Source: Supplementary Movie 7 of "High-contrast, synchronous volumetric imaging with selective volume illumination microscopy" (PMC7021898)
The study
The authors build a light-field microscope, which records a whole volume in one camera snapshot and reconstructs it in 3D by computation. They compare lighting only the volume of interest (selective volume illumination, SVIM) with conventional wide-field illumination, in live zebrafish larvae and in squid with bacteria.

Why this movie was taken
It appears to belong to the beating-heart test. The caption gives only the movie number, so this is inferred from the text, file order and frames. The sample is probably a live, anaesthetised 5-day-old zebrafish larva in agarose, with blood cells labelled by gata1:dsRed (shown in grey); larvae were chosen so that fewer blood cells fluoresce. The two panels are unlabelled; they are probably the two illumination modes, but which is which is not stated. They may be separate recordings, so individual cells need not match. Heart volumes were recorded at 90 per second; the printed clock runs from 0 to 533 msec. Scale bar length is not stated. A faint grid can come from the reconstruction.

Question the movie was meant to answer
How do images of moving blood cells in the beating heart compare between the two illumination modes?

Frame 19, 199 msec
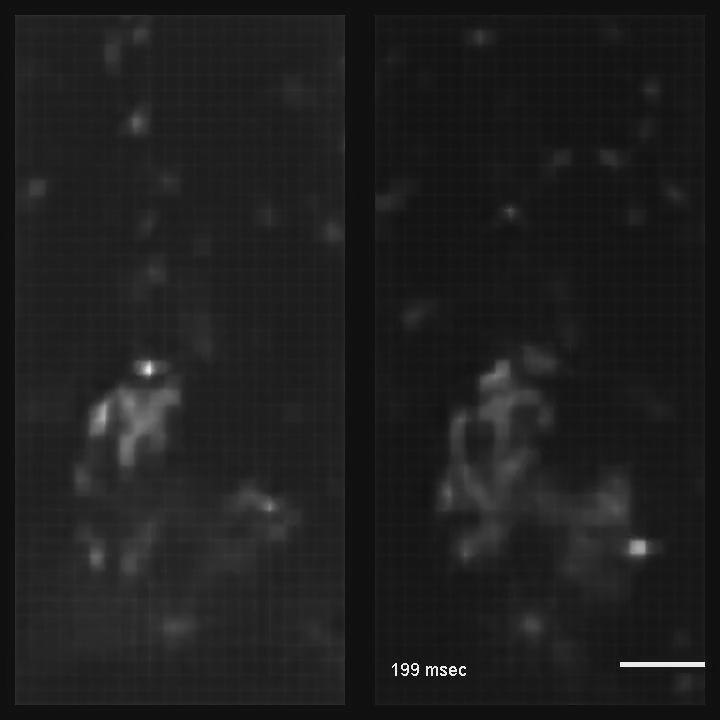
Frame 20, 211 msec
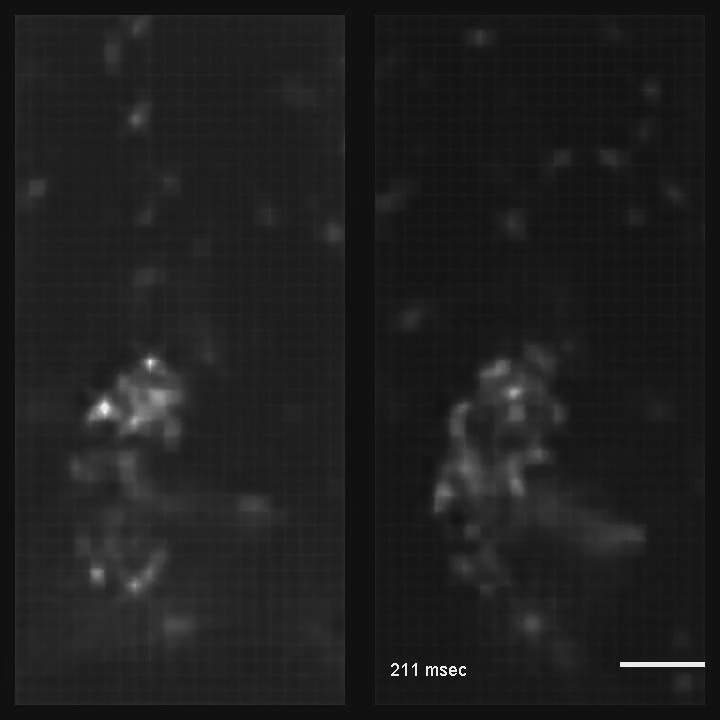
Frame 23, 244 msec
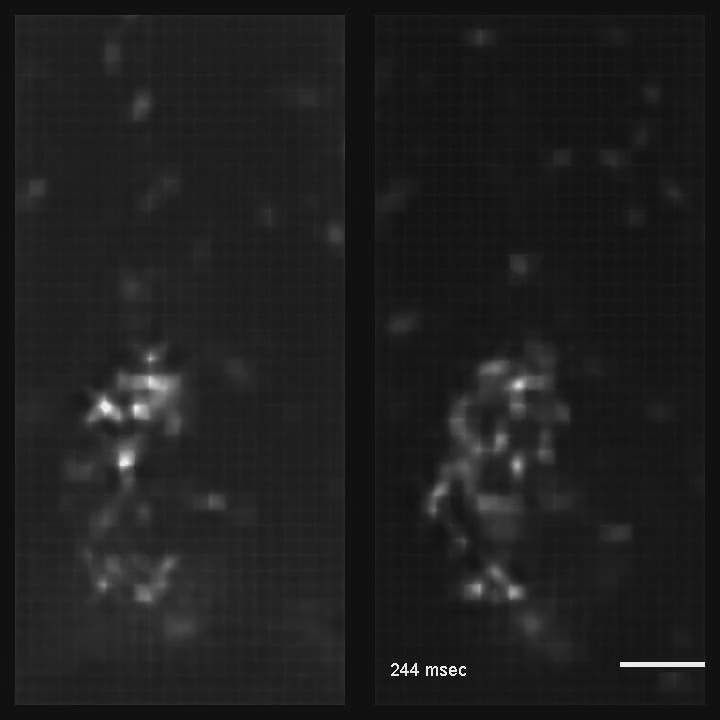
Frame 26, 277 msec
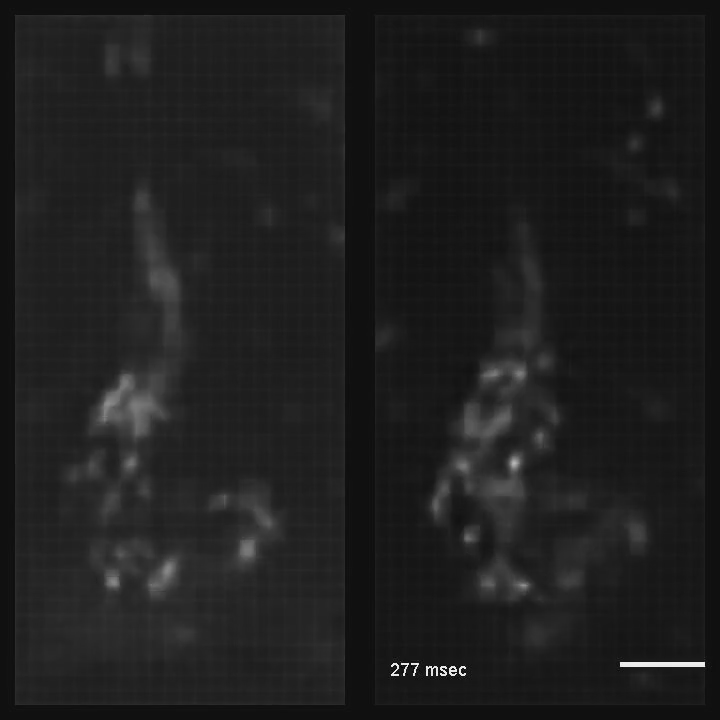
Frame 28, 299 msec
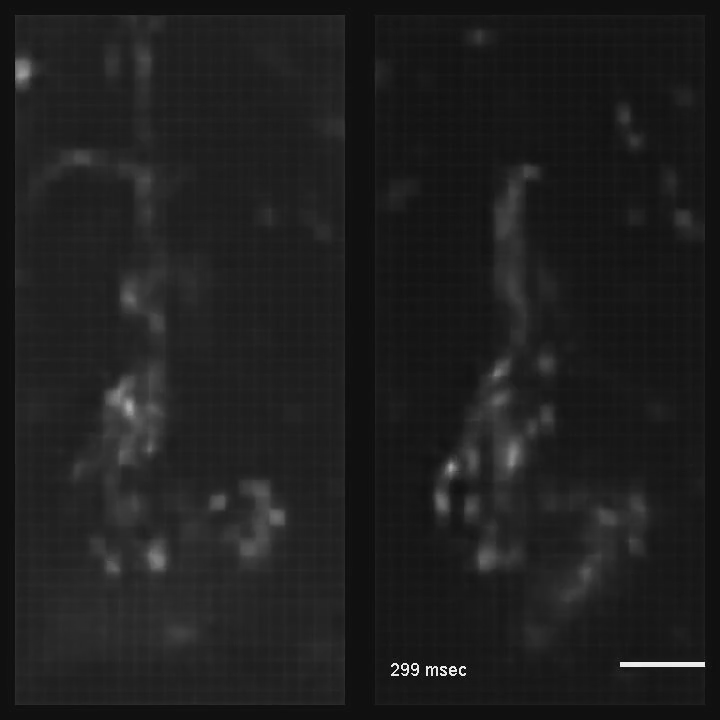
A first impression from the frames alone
Cells in a track beside the main artery creep toward the heart, against arterial flow. Seen: around 144-188 msec signal at the far end of the main vessel splits into two side-by-side spots, at times like an inverted U. From about 188 msec a spot lies just beside the main vessel. It holds nearly still to about 244 msec, shifts slightly heartward during the next ejection, steps further between about 344 and 366 msec, and creeps on to 499 msec. From about 399 msec a second spot follows behind it in the same track. Main-vessel cells move outward meanwhile. Inference: a separate vessel runs back alongside the ventral aorta, perhaps joined to it by a hairpin. The step comes as the expelled bolus reaches this level, which favours an arterial feed (such as a hypobranchial artery or recurrent arch branch) over a vein (such as the inferior jugular). The notes describe only outward creep here. No matching track is clear in the second panel.

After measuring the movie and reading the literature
Blood cell creeps heartward beside the main artery
In one recording of one larval zebrafish, one blood cell moves slowly about 47 micrometres toward the heart in a track beside the main outflow artery, and a second enters behind it, while cells in the artery move away from the heart; this points to a small neighbouring vessel whose identity is not settled.

The limits come first. The movie is averaged through depth, so the vessel cannot be followed in 3D or named. The one available test of an arterial feed failed: the cell ran at 195 um/s in one ejection but 30 um/s in the other, and shifting the beat trace in time matches its speed as well in 28% of cases.

What is seen is still clear. The ventral aorta carries blood away from the heart. In the left panel, one cell in a narrow straight track about 30 px (18 um) to its side goes the other way, from y 36 to y 115: about 47 um, or 90 um/s. It stands about 20 grey levels above background, where control columns vary by under 1. A second cell enters the track behind it, its lower edge moving from y 20 to 48, though the image edge hides part of it. Aortic cells meanwhile go outward at about 1600 um/s in ejection and 200-300 um/s in diastole.

It is not a ghost: directions oppose, correlation at the offsets tested is at most 0.195, and in frame 30 the side cell stays bright while the aorta beside it is nearly dark. It is not drift: fixed specks stay put.

The first reading needs correcting. The cell is in the track from frame 1, so it did not visibly split from the main vessel. It moves during the supposed pause. Image blocks of about 15 px exaggerate steps. No hairpin is resolved.

The hypobranchial artery is the best single name, at about even odds. It joins the first pharyngeal arteries and extends caudally along the ventral aorta at 3-14 dpf (PMC10444023). A vein is a serious rival. The endothelial movie does not decide: no tube is plain at the track, but a weak hump nearby could match it, since alignment between movies is uncertain by 8-10 px.

In the right panel, one spot close to the track does not move at all. That counts against steady flow in both recordings, or is a fixed object.

The paper prints the spot in Supplementary Fig. 7e, unmarked, and does not discuss it in the parts read. The anatomy is known. What remains is direction and speed from one fish, one full transit, one entry and two beats.

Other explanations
1. Vein draining to the heart, such as the inferior jugular vein (about 33%). For: heartward direction, slow flow, no proven beat-locking. Against: nothing measured excludes it; one search found no larval description.
2. Another small vessel or recurrent arch branch (about 12%). Against: the track is straight and parallel to the aorta; arch branches in view leave at y about 160 and 290.
3. Reconstruction ghost (about 2%). Against: opposite direction; correlation at most 0.195 over the offsets tested; in frame 30 the aorta beside it is 5.4 grey levels and the side spot 14.8.
4. Different cells in sequence (about 2%). Against: continuous kymograph band.
5. Drift or fixed object (about 1%). Against: the 2 specks checked in the left panel do not move; the starting place falls from 45 to 33 grey levels, background.

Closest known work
Nearest: PMC10444023 (opened). Same: hypobranchial artery along the ventral aorta in larval zebrafish of this age. Different: passages read give anatomy in flk1:egfp fish; a search for blood flow, perfusion, erythrocyte and gata1 found nothing on flow in this vessel. What is left as new: direction and rough speed of one cell in a vessel at this site, if it is that artery. PMC8091578 (opened): thyroid extends along the hypobranchial arteries, to 5 dpf; no flow in passages read. PMC13195751 (opened): no match for hypobranchial. PMC8284633 and PMC5946799 (not opened, abstracts): blood flow inside the heart.

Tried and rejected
Ghost at a constant offset; drift or fixed object; duplicate frames (none). Beat-locking: not supported. Moving track in the right panel: none in 20-px columns, though the same kymographs show the left track and main-vessel cells. The still spot at (479, 36) maps to left x 113-117 using two fixed specks offset 362-366 px; its y range is 2.3 px. It may be a parked cell or any fixed bright object. Endothelial tube in movie 6: inconclusive because alignment is uncertain by 8-10 px. Junction with the main vessel: signal leans left near the top in frames 13-18, but no loop is resolved.

